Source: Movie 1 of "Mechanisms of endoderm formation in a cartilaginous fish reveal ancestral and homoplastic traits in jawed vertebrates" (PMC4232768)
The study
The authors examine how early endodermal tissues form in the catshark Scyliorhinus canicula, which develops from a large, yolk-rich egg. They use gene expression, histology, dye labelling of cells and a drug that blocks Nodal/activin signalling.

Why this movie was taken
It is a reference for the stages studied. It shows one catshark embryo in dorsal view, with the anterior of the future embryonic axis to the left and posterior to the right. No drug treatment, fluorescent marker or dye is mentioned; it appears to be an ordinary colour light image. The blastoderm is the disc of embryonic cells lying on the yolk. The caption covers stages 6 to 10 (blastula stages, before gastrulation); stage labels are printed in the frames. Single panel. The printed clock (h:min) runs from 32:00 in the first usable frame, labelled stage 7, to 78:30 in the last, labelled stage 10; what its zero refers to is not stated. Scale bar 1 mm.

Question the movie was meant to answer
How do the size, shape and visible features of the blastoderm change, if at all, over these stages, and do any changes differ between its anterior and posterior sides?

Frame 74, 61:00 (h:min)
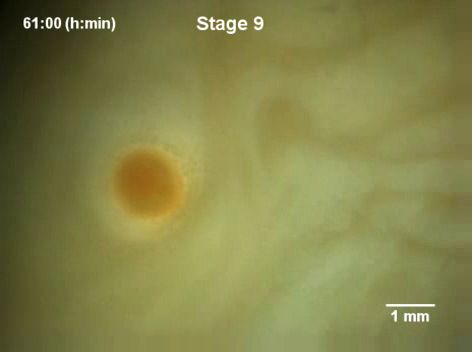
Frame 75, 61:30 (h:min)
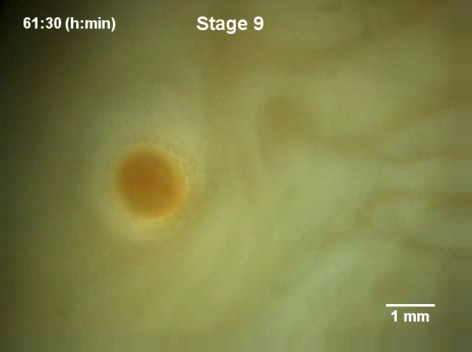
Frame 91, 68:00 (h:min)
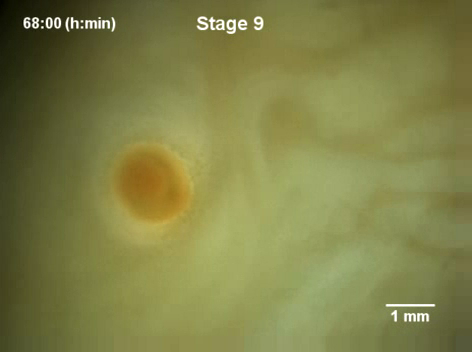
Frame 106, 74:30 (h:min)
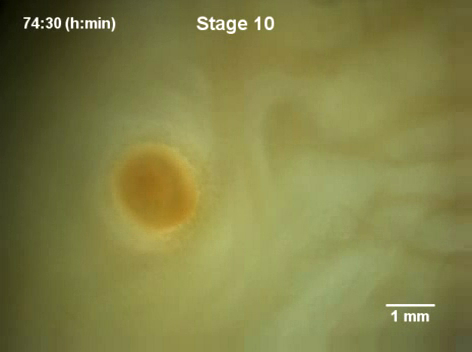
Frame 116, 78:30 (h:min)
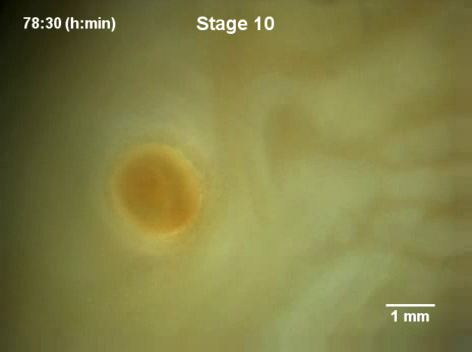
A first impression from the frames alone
A compact dark patch forms behind the posterior margin at stage 9, then spreads into a strip. Seen: a patch about 0.2 mm across is faint at 63:00, clear by about 65:00 and compact to about 71:30. It is set off from the dense centre by a paler band and is diffuse along the inner posterior rim by 74:30. It moves with the disc while the lighting stays similar. Inference: a second, local cavity may open under thin cells after the stage 7 crescent was lost, so the posterior blastocoel may close and reopen instead of persisting. Alternatives are a cluster of deep cells gathering before the margin thickens, or local loss of contact with the yolk. The background does not mention this patch.

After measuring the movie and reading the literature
Dark patch behind catshark blastoderm centre, cause unknown
In the one catshark embryo filmed, a dark patch about 0.2 mm wide appears at stage 9 on the future tail side of the embryonic disc, where an earlier dark crescent had faded, and blurs into a strip about 10 hours later; it may be the known fluid cavity becoming visible again, but the movie cannot tell a cavity from a groove or a clump of cells.

The tests that would name this feature cannot be run: there is one embryo, no section of it, one lamp position and no second stage 9 movie (the other starts at stage 12). The one mechanism test available in the pixels, colour, did not discriminate.

What is seen is solid. At stage 7 a dark crescent, called blastocoel in the legend, lies on the posterior side. Along the ray at 30 degrees it gives a drop of 8 grey levels at frame 1, and almost nothing from frame 31 to 73. A new drop then grows in that sector to about 11 at frame 95 and declines. With nine shifted centres it is two to three times the strongest dip elsewhere from frame 85 to 99, without overlap. At frame 79 it is not above dips elsewhere, and a lighting change and an encoding step fall near the onset, so the start is uncertain. The patch is about 0.2 mm wide, lies half a radius behind the centre, and becomes a short strip by frames 103-105. It moves about 0.075 mm over the yolk, which argues against a yolk mark.

What it is remains open. I first read it as hollow because it is less red than the band inside it. That fails: redness falls outward everywhere, and at equal radius the patch is slightly redder than its flanks. Anatomy is the remaining guide. Sections show a space behind the dense centre at stage 10 and a loose one at stage 9 (Fig. 5B1, F1), and Coolen 2007 describes a blastocoel there at stage 10. But one stage 9 section has only small gaps (Fig. 5K1), 4 of 4 embryos labelled at the posterior margin at stage 9 sent cells inwards near this site (Table S1; Fig. 3C, D), and the surface can dip in front of the margin (Figs 3C, 4C). I put the known cavity at 45%, deep cells at 25% and a groove at 20%.

That the blastocoel closes and reopens is untested. A blastocoel roof reported at stage 7/8 suggests that the cavity may simply fade from view and return.

The paper reports the loss of the crescent but not this patch, in its legends, the text read or any main figure. What is new is small: a live time course in one embryo. The 1993 staging series, not accessible here, may already describe it.

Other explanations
1. Cluster of internalised deep cells (about 25%). For: 4 of 4 embryos labelled with DiI at the posterior margin at stage 9 had labelled cells in the deep mesenchyme 24 h later (Table S1), described as a cluster close to the site (Fig. 3C, D); Fig. 6F draws marker-positive deep cells in this region at stages 9-10; Fig. 1L has a dark posterior spot, though probe-stained; patch slightly redder than flanks at equal radius. Against: the authors describe these cells as of low cohesion; the patch is far less red than the dense core (1.30-1.33 against about 1.42).
2. Surface groove in front of the thickening margin (about 20%). For: concave surface there after stage 9 + 24 h (Fig. 3C, 4C); later strip shape. Against: compact first and before stage 10; one lamp position, so untested.
3. Yolk feature seen through the disc (about 5%). Against: the patch moves about 3.5 px over the yolk.
4. Lighting or compression artefact (about 5%). For: jumps at 74-75 and 80-81 at onset. Against: smooth rise to 95 and fall after.

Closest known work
Nearest: PMC1847705 (Coolen 2007; opened, passages read, figures not viewed). Same species; blastocoel at stage 10 with dense mesenchyme anterior to it and dispersed cells behind; blastocoel on the posterior side from its earliest stages; roof of elongated cells at stage 7/8. Left as new: only the live time course in one embryo, a spot at stage 9 that becomes a strip.
PMC4232768 (source; opened): loss of the crescent, sections with spaces, internalised cells.
PMC13240850 (catshark micro-CT; opened by keyword): only late organs returned.
PMC4029171 (chick ingression; search result only).
Ballard et al. 1993, the staging series, was not found and not read; it may already describe this stage 9 appearance.

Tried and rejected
- Colour as a test of hollow against cells: rejected after the equal-radius comparison.
- Darkest-point search in the posterior half: mostly locked on to the upper inner rim before frame 89, so it could not time the onset.
- First background shift returned zero because of the fixed overlay; repeated on a yolk window.
- Onset at 63:00: not upheld, the dip there matches those elsewhere.
- Pure splice artefact: rejected, contrast grows for 14 frames after the last jump.
- Movie 2 as a repeat: wrong stages.

